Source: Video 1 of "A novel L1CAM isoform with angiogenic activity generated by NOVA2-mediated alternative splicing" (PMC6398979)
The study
The authors examine alternative splicing of the cell adhesion molecule L1CAM in endothelial cells, the cells that line blood vessels. They focus on a variant called L1-ΔTM, which lacks the exon encoding the transmembrane domain, and test what it does in cultured endothelial cells and in mice.

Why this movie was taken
It belongs to a Matrigel tube formation assay, a culture test of how endothelial cells organise on a gel. The cells are moEC, an immortalised mouse endothelial line with little or no L1CAM of its own. Left panel (A): cells transduced with empty vector, the control. Right panel (B): cells transduced with L1-ΔTM. For this assay the methods describe growth factor-reduced Matrigel and complete growth medium. The images are greyscale and appear to be transmitted light with no fluorescent marker; the exact time-lapse optics are not stated. The printed clock runs from 0 to 1300 min in both panels; about 131 distinct images suggest roughly 10 min steps (inferred). Scale bars 50 µm.

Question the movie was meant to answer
How do the cells in each panel behave and arrange themselves on the gel over time, and do the two panels differ?

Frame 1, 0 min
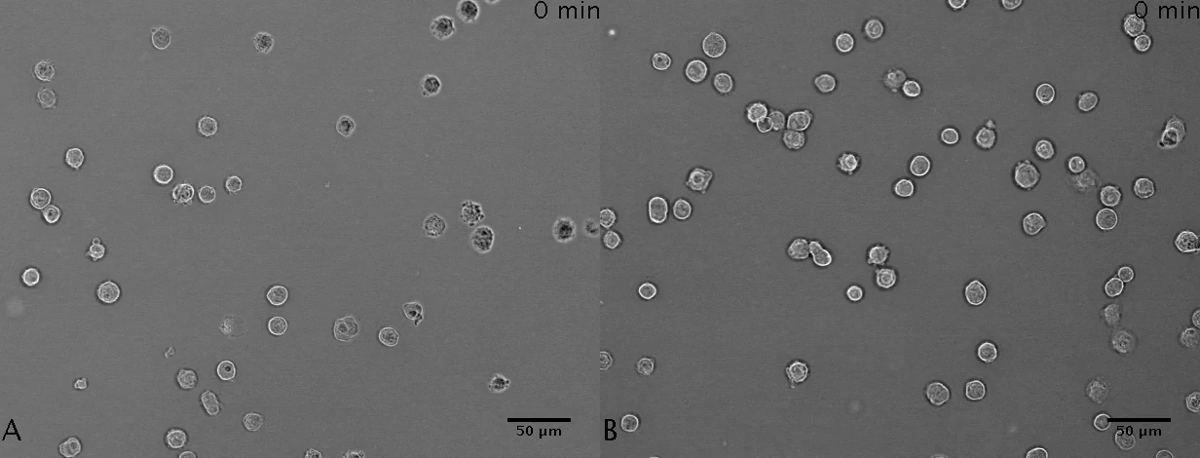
These mouse endothelial cells have just been seeded on growth factor-reduced Matrigel, a gel rich in laminin and collagen IV. On such gels, endothelial cells typically grip the matrix through integrins, spread, pull on the gel with actomyosin, migrate toward one another and join through cadherin junctions into cords that outline a mesh. The experiment asks whether L1-ΔTM changes that programme. Without a membrane anchor, this L1CAM variant is probably released, and it could then act on the secreting cell and its neighbours. In other work, extracellular L1CAM triggers signalling in endothelial cells and soluble forms have been reported to promote angiogenesis (PMC5343790), with integrin αvβ3 among its endothelial partners (PMC5190064). Because moEC make little L1CAM of their own, the empty-vector cells serve as a near-null baseline.

At time zero neither population has organised. Nearly all cells are round, as expected after detachment, with cortical tension still outweighing adhesion. Some L1-ΔTM cells carry small knobs or ruffled margins, either blebs or the first probing protrusions, and a few touch in pairs or small clusters, which may simply reflect how they settled. Several control cells look dark and granular, possibly damaged or at another focal depth. The L1-ΔTM field also starts more crowded, with roughly 65 cells against about 40, and shorter distances between cells could by themselves favour contact, so later differences need to be read with that in mind.

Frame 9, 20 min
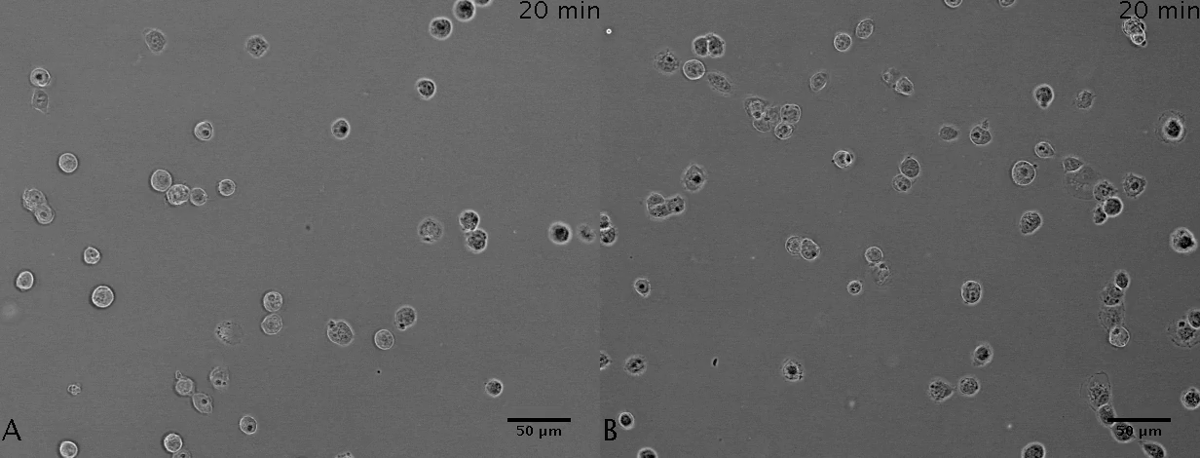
Cells in both populations are starting to grip the gel. Integrin binding to laminin and collagen probably lets actin-driven protrusion begin to overcome the cortical tension that kept them round. The change is more widespread among the L1-ΔTM cells: several become oval or angular, and a few along the right of their field spread into thin, faint sheets that bridge neighbours. Their surface knobs have mostly gone by 10 min, which favours transient blebs over stable protrusions. Most control cells are still round, though a lower pair has become tapered and now touches.

New contacts form in both populations over short gaps, so this early pairing need not depend on L1-ΔTM, and crowding still favours it there. One large L1-ΔTM cell is replaced by two tightly apposed cells, possibly a division.

Dark centres now appear in many L1-ΔTM cells too, so focal depth explains the dark control cells better than damage does.

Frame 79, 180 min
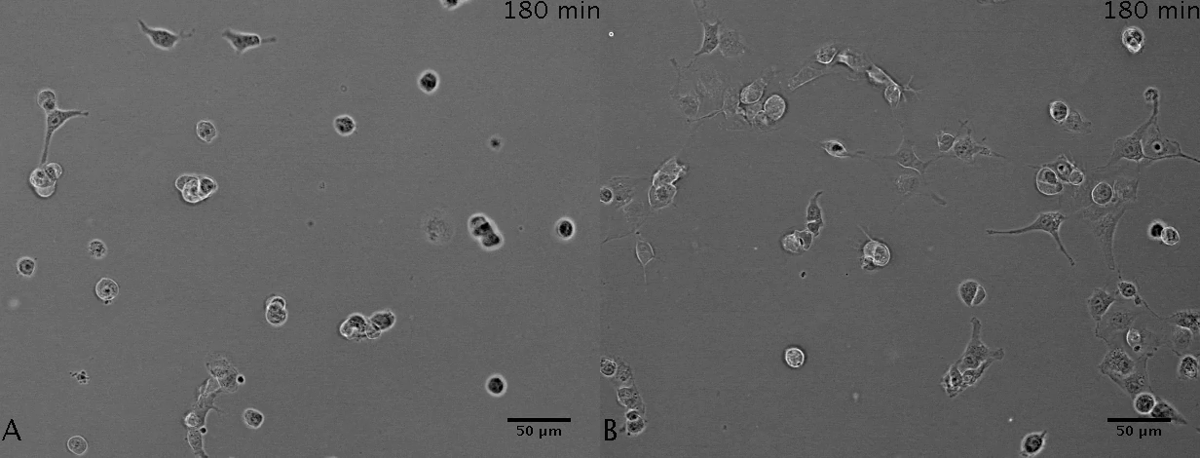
The L1-ΔTM cells have moved from gripping the gel to spreading, polarising and linking up. Their clusters flatten into thin sheets and send out long processes, probably through integrin signalling and Rac-driven actin protrusion, with actomyosin pulling the rear in. The links are provisional: an upper chain arches over to a star-shaped cell by 130 min, but that link is no longer visible at 180 min. On the right, one cell leaves its cluster on two long arms, while another extends a process almost to the group below.

Control cells can do the same, but few do. Two become spindle-shaped, one branched cell reaches a neighbouring cluster, and a lower group flattens into a short chain. Most stay round, and a loose row of them rounds up into a compact clump, so cell–cell adhesion works without much spreading. Several isolated L1-ΔTM cells also stay round, however, and spreading there is concentrated in clusters. Contact with neighbours, and hence the denser seeding, therefore remains a competing explanation for the difference.

One rounded L1-ΔTM cell, a single sphere at 150 min, has carried a cleft since 160 min, probably cytokinesis.

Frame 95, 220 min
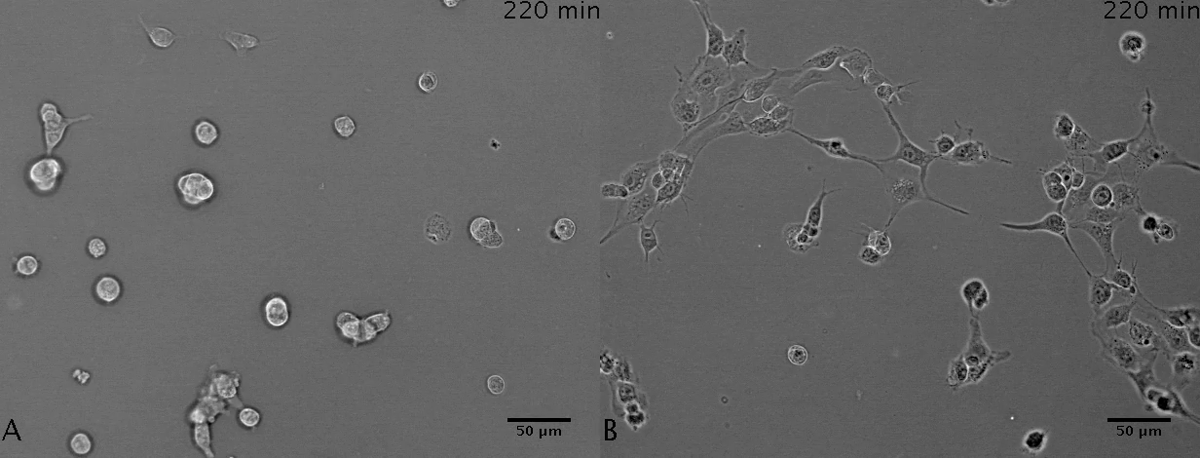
The L1-ΔTM cells are turning local contacts into a continuous multicellular network. The upper chain is joined to the star-shaped cell by a straight process from 200 min, and a spindle cell connects to that cell from the other side. Elongated cells lie side by side between the upper and left clusters, like an early cord. On the right, extended cells now link the upper and lower groups. The straight processes suggest actomyosin tension held at cell–cell contacts, probably by cadherins. A focus shift near 200 min sharpens thin processes, so the upper link called absent at 180 min may only have been out of focus.

Control cells show no matching progress. The branched cell shortens toward its neighbouring cluster, a small clump rounds up further, and isolated cells stay round, suggesting that cohesion and contraction outweigh spreading. Their abrupt brightening at 190 min is also focal.

The cleft L1-ΔTM cell stays two-lobed and now touches a process from the group below; division remains unproven.

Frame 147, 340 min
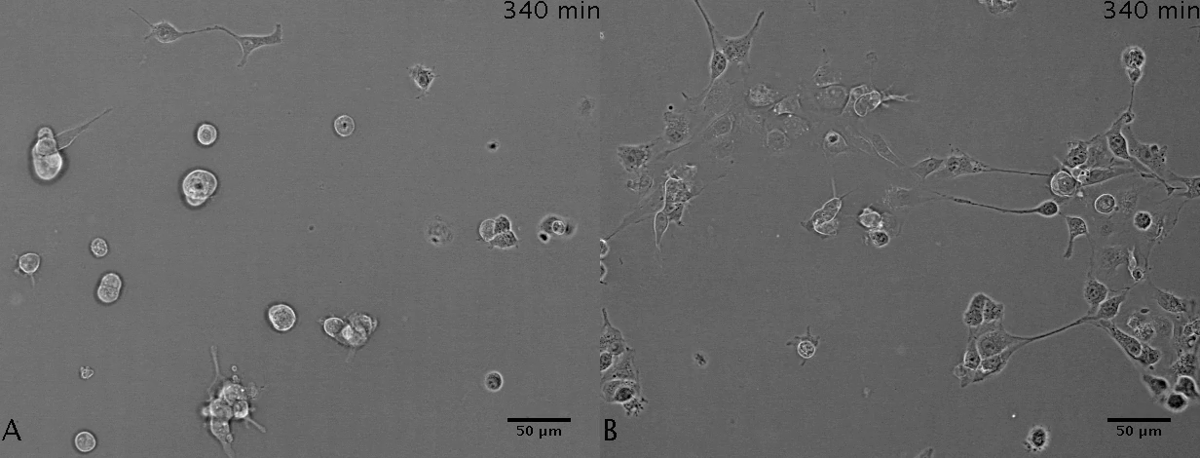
The L1-ΔTM cells are rebuilding their network as well as extending it. The lower group and the right-hand population each send a process toward the other; the tips are still just apart at 300 min and joined by 310 min. The straight, taut strand persists at 340 min, suggesting that its junctions bear actomyosin tension. Cells beside the former star-shaped cell also send a long process to the right-hand group, while one cell there extends a process back toward them. Meanwhile, the upper loop opens: its spindle cell shortens and broadens, losing its long link, and neighbours flatten into thin sheets. A focus change near 280 min exaggerates their fading, but not this shape change. The left cluster first compacts, then spreads again, so cohesion and spreading seem to compete here too. The cleft cell above the lower group becomes two angular, adjoining cells, which supports division.

Control cells can also connect: two upper spindle cells are joined by a thin process by 280 min. Most others stay round or clumped, although the lower clump grows spikes. One round control cell becomes two-lobed at 300 min, possibly dividing.

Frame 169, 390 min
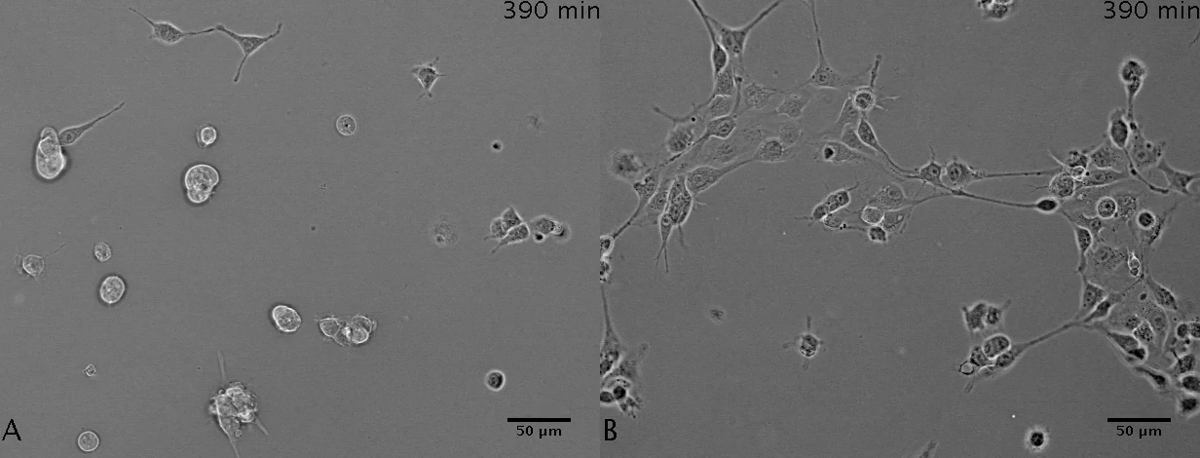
The L1-ΔTM cells are joining separate territories into one longer network. The long process from the right-hand group meets the arch's advancing cells by about 360 min, and by 390 min elongated cells continue that path into the arch, while its left side draws back into a chain of tapered cells. Probably actomyosin is gathering spread cells along tensed contacts; sharper focus exaggerates their thickening, and some of the earlier opening of the loop may have been focal too.

On the right, a tapered cell reaches the cell below by 360 min and stays attached, bordering the group with an edge cord. In the lower group, a flat cell rounds up from 360 min and looks two-lobed at 390 min, suggesting mitosis, yet the taut strand beside it holds, probably carried by its neighbour.

A few control cells also spread further: the upper pair stays linked, one cell elongates away from its clump, and a trio becomes angular and touches its neighbours. Most remain round, so spreading looks delayed or weak rather than absent.

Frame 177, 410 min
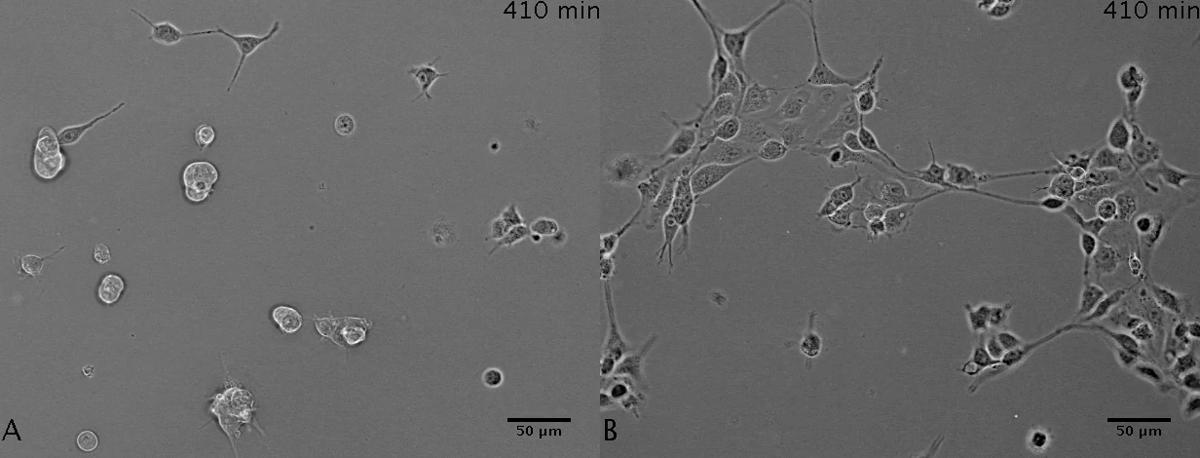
The L1-ΔTM network is absorbing new cells without breaking. In the lower group, the two-lobed cell has separated by 400 min into two adjoining cells that lose their rounded outlines by 410 min, so the earlier reading of mitosis is now well supported. The daughters probably rebuild integrin adhesions as they leave mitosis. The taut strand beside them persists and runs more smoothly into the lower edge of the right-hand group, as if tension were aligning the cells it connects.

Along that group's inner edge, an angular cell extends a thick process to the dark spindle cell at the end of the long link, reinforcing the border cord. Below it, a tapered cell lengthens into the group's interior.

An isolated L1-ΔTM cell stays round and loses most of its spikes, so the variant does not ensure spreading; contact with neighbours may help sustain it.

Control cells change little. The lower clustered cells flatten at one margin, while the linked upper pair holds.

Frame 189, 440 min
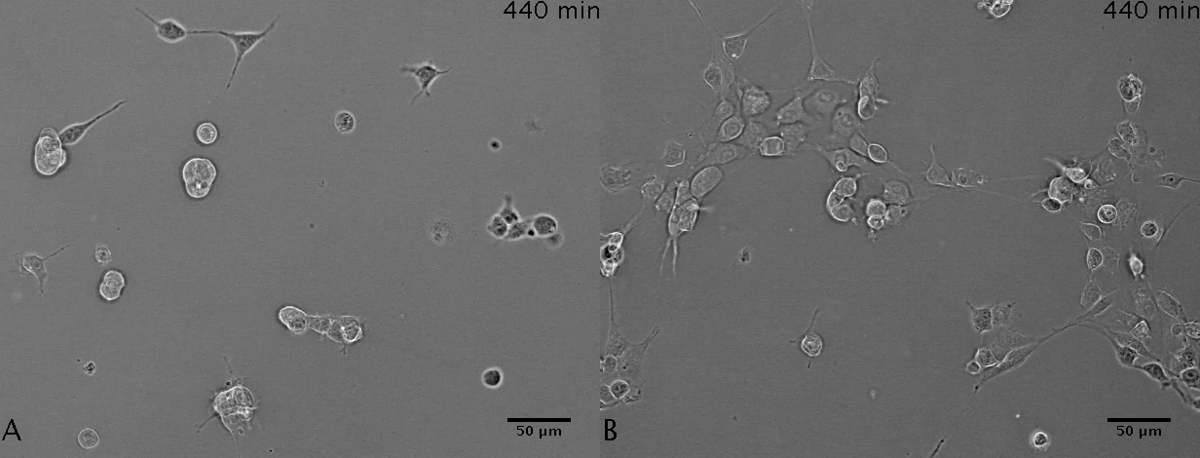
The L1-ΔTM network is mostly holding its architecture while cells adjust within it. The abrupt thinning of cells and links near 430 min is focal, since it affects the whole field in one step while the connections stay in place. The long links between the arch and the right-hand group persist, and the taut strand still joins the lower group. At its bend, several processes run side by side before diverging into the inner and lower edges of the right-hand group. Sharing tension among several cells could explain why this strand survived a neighbour's division. Beside it, one cell of the lower group now lies as a broad, thin sheet, consistent with post-mitotic respreading, though the new focus may exaggerate this.

Control cells make a modest local gain: an oval cell closes the gap to the flattened trio, forming a short chain by 440 min. Nearby clumps stay compact, and one smooths its outline, suggesting that cohesion still exceeds spreading.

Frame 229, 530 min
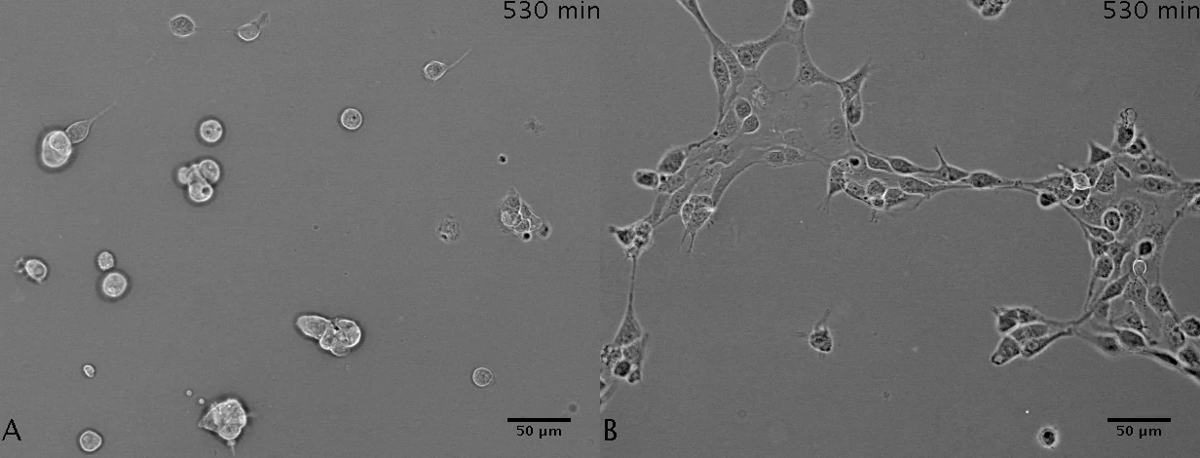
The L1-ΔTM cells are turning thin links into multicellular cords. Cells midway along the path from the arch, and rounded ones clustered beside it, have elongated and lined up by 500 min, forming a cord several cells wide near the arch that narrows toward the right-hand group. The lower group draws in and its taut strand shortens as cells fill it, as if actomyosin tension were reeling neighbours together. On the left, the process that already reached the upper cells at 420 min, and only faded with defocus at 440 min, is now a taut strand to the group below, with a triangular cell body pulled toward it. The arch's outer cells taper into long struts around a thin sheet; sharper focus adds contrast, but not this realignment.

Control cells move the other way: both cells of the upper pair round up and withdraw their outer processes, although a hair-thin tether still joins them; the short chain compacts, and the large clump loses long spikes. Control spreading is therefore reversible, probably because weak attachments yield to cortical tension, while the cell–cell contact outlasts it.

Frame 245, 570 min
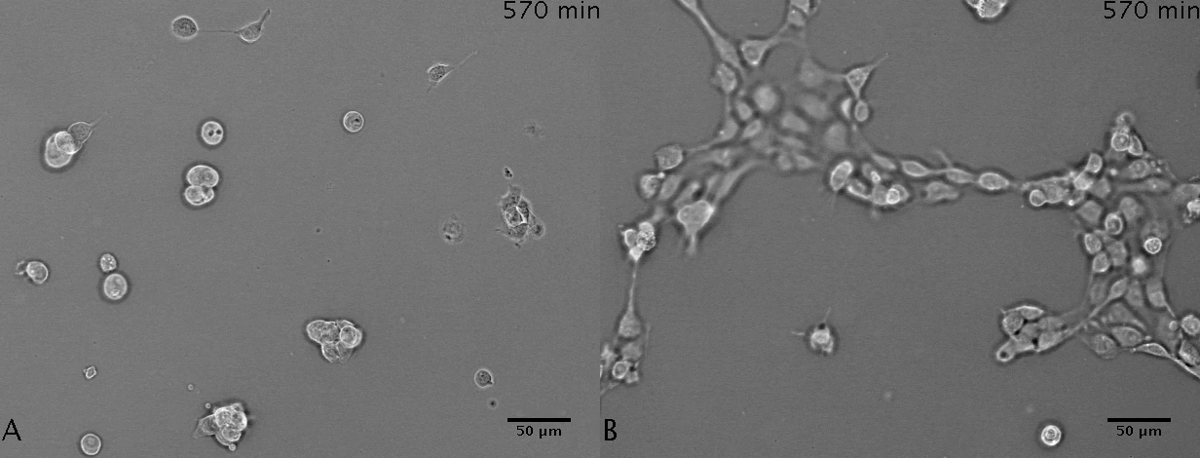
The L1-ΔTM cells are keeping their network connected while cells shift position within it. The links from the arch to the right-hand group and from there to the lower group persist. The abrupt brightening and apparent rounding at 570 min are focal, because they affect this whole field in one step. Before that, cells along the right-hand group's inner edge shorten into compact bodies while a thin strand still spans the border, so tension may be carried by slender processes rather than cell bodies. A spindle cell there extends the lower strand into the group's interior by 560 min. At the lower group's outer tip, a cell rounds up at 550 min; whether it is dividing or losing grip is unclear.

Control clusters draw in further: the trio packs into a tight stack and the short chain becomes a clump, consistent with cohesion exceeding spreading. One small group on the right stays irregular and broadens. The upper pair stays joined by its thin tether, and one partner lengthens its outer process again, so even weakly spread control cells can regain some grip.

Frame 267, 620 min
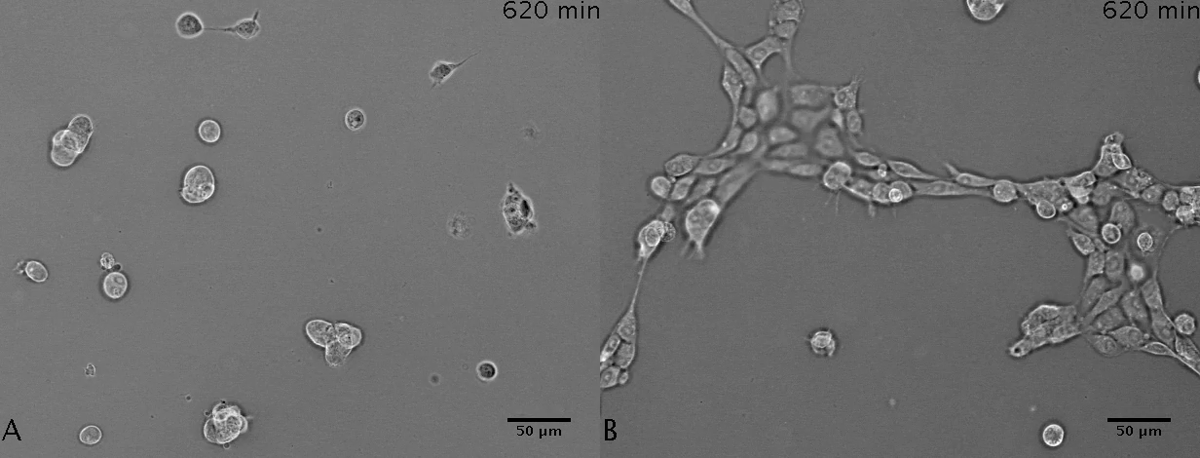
The L1-ΔTM cells are smoothing their cords, as beaded chains become aligned spindle cells. On the arch's long link to the right-hand group, oval cells lengthen and slide alongside one another, most clearly by 620 min; on the left, a rounded knot tapers into the taut strand, and the cell below it elongates too. Sharper focus exaggerates this, but the outlines change as well. Actomyosin tension along the cords probably orients the cells. The lower group closes its gaps by 620 min, probably by extending cell–cell contacts, and its rounded tip cell stays attached without visibly dividing. The isolated L1-ΔTM cell remains unspread and retracts its spikes, again consistent with neighbour support.

Control cells use adhesion to compact instead. The tight stack merges into one smooth outline by about 600 min, and a flattened cell rounds against its clump. The right-hand group, broadening at 570 min, draws in, so that spreading was not sustained. The upper pair stays linked, showing that control contacts can persist without recruiting a network.

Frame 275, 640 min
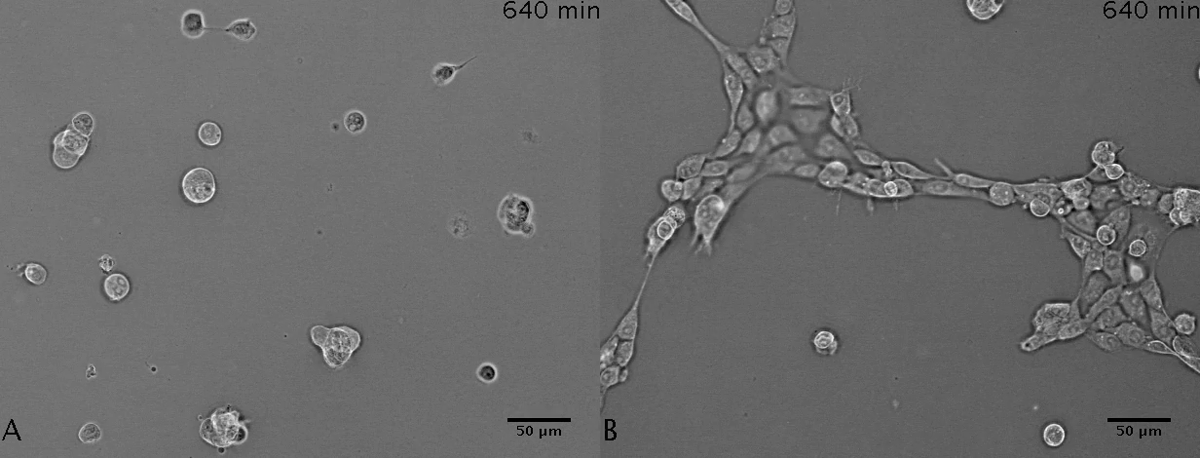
The L1-ΔTM cells are closing a small gap inside their network, while its longer links hold. Above the arch, an angular cell and its neighbours draw toward the central sheet, and the bare gel between them narrows at 630 min and is almost gone by 640 min. Actomyosin shortening along the bordering strand, with new cell–cell contacts zipping up behind it, is the likely cause; active crawling could also contribute. At the arch's lower arm, a large cell keeps its spiky foot on the gel and lengthens slightly, consistent with adhesions resisting tension from the sheet. Not every member stays spread: the cells projecting above the right-hand group round up by 630 min yet remain attached.

Control cells keep compacting. The irregular right-hand group rounds within 10 min, and the three-lobed cluster fills the clefts between two of its lobes, while the third persists as a separate knob. Without firm anchorage to the gel, contraction probably pulls contacting cells into aggregates rather than cords. The upper pair's link persists.

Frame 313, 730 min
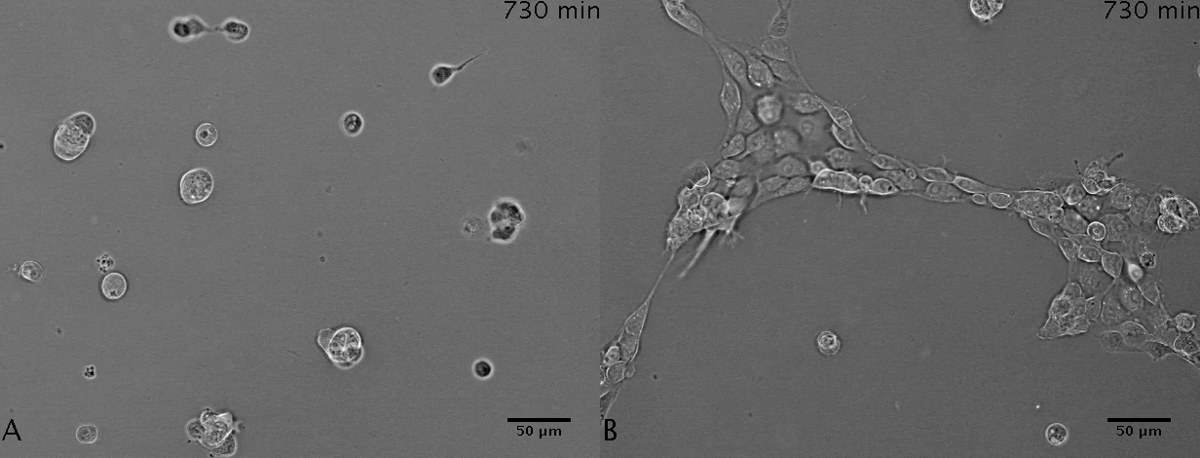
The L1-ΔTM network is remodelling at one anchorage point without losing its long links. On the arch's lower arm, the spiky-footed cell pushes a long, straight process over bare gel from about 670 min, while its body shifts into the neighbouring cluster by 730 min. Actin protrusion probably extends the foot while cell–cell adhesion and actomyosin draw the body inward. That cluster becomes lobed and granular, with a thin, rounded membrane bulge from 680 min. This suggests blebbing under high contractility, or damage or early death in some members, yet the taut strand below it holds. Along the arch's upper border, the angular cell elongates and aligns with its neighbours, while the lower group retracts its protruding tip.

Control clusters continue to round up; the tight stack is now a smooth ball. One cell of the upper pair is round from about 650 min, briefly constricts at 680 min, and is two-lobed from 710 min, with two joined bodies at 730 min. That sequence fits mitosis, although blebbing is not excluded, and the thin link to its partner survives it. No control network forms.

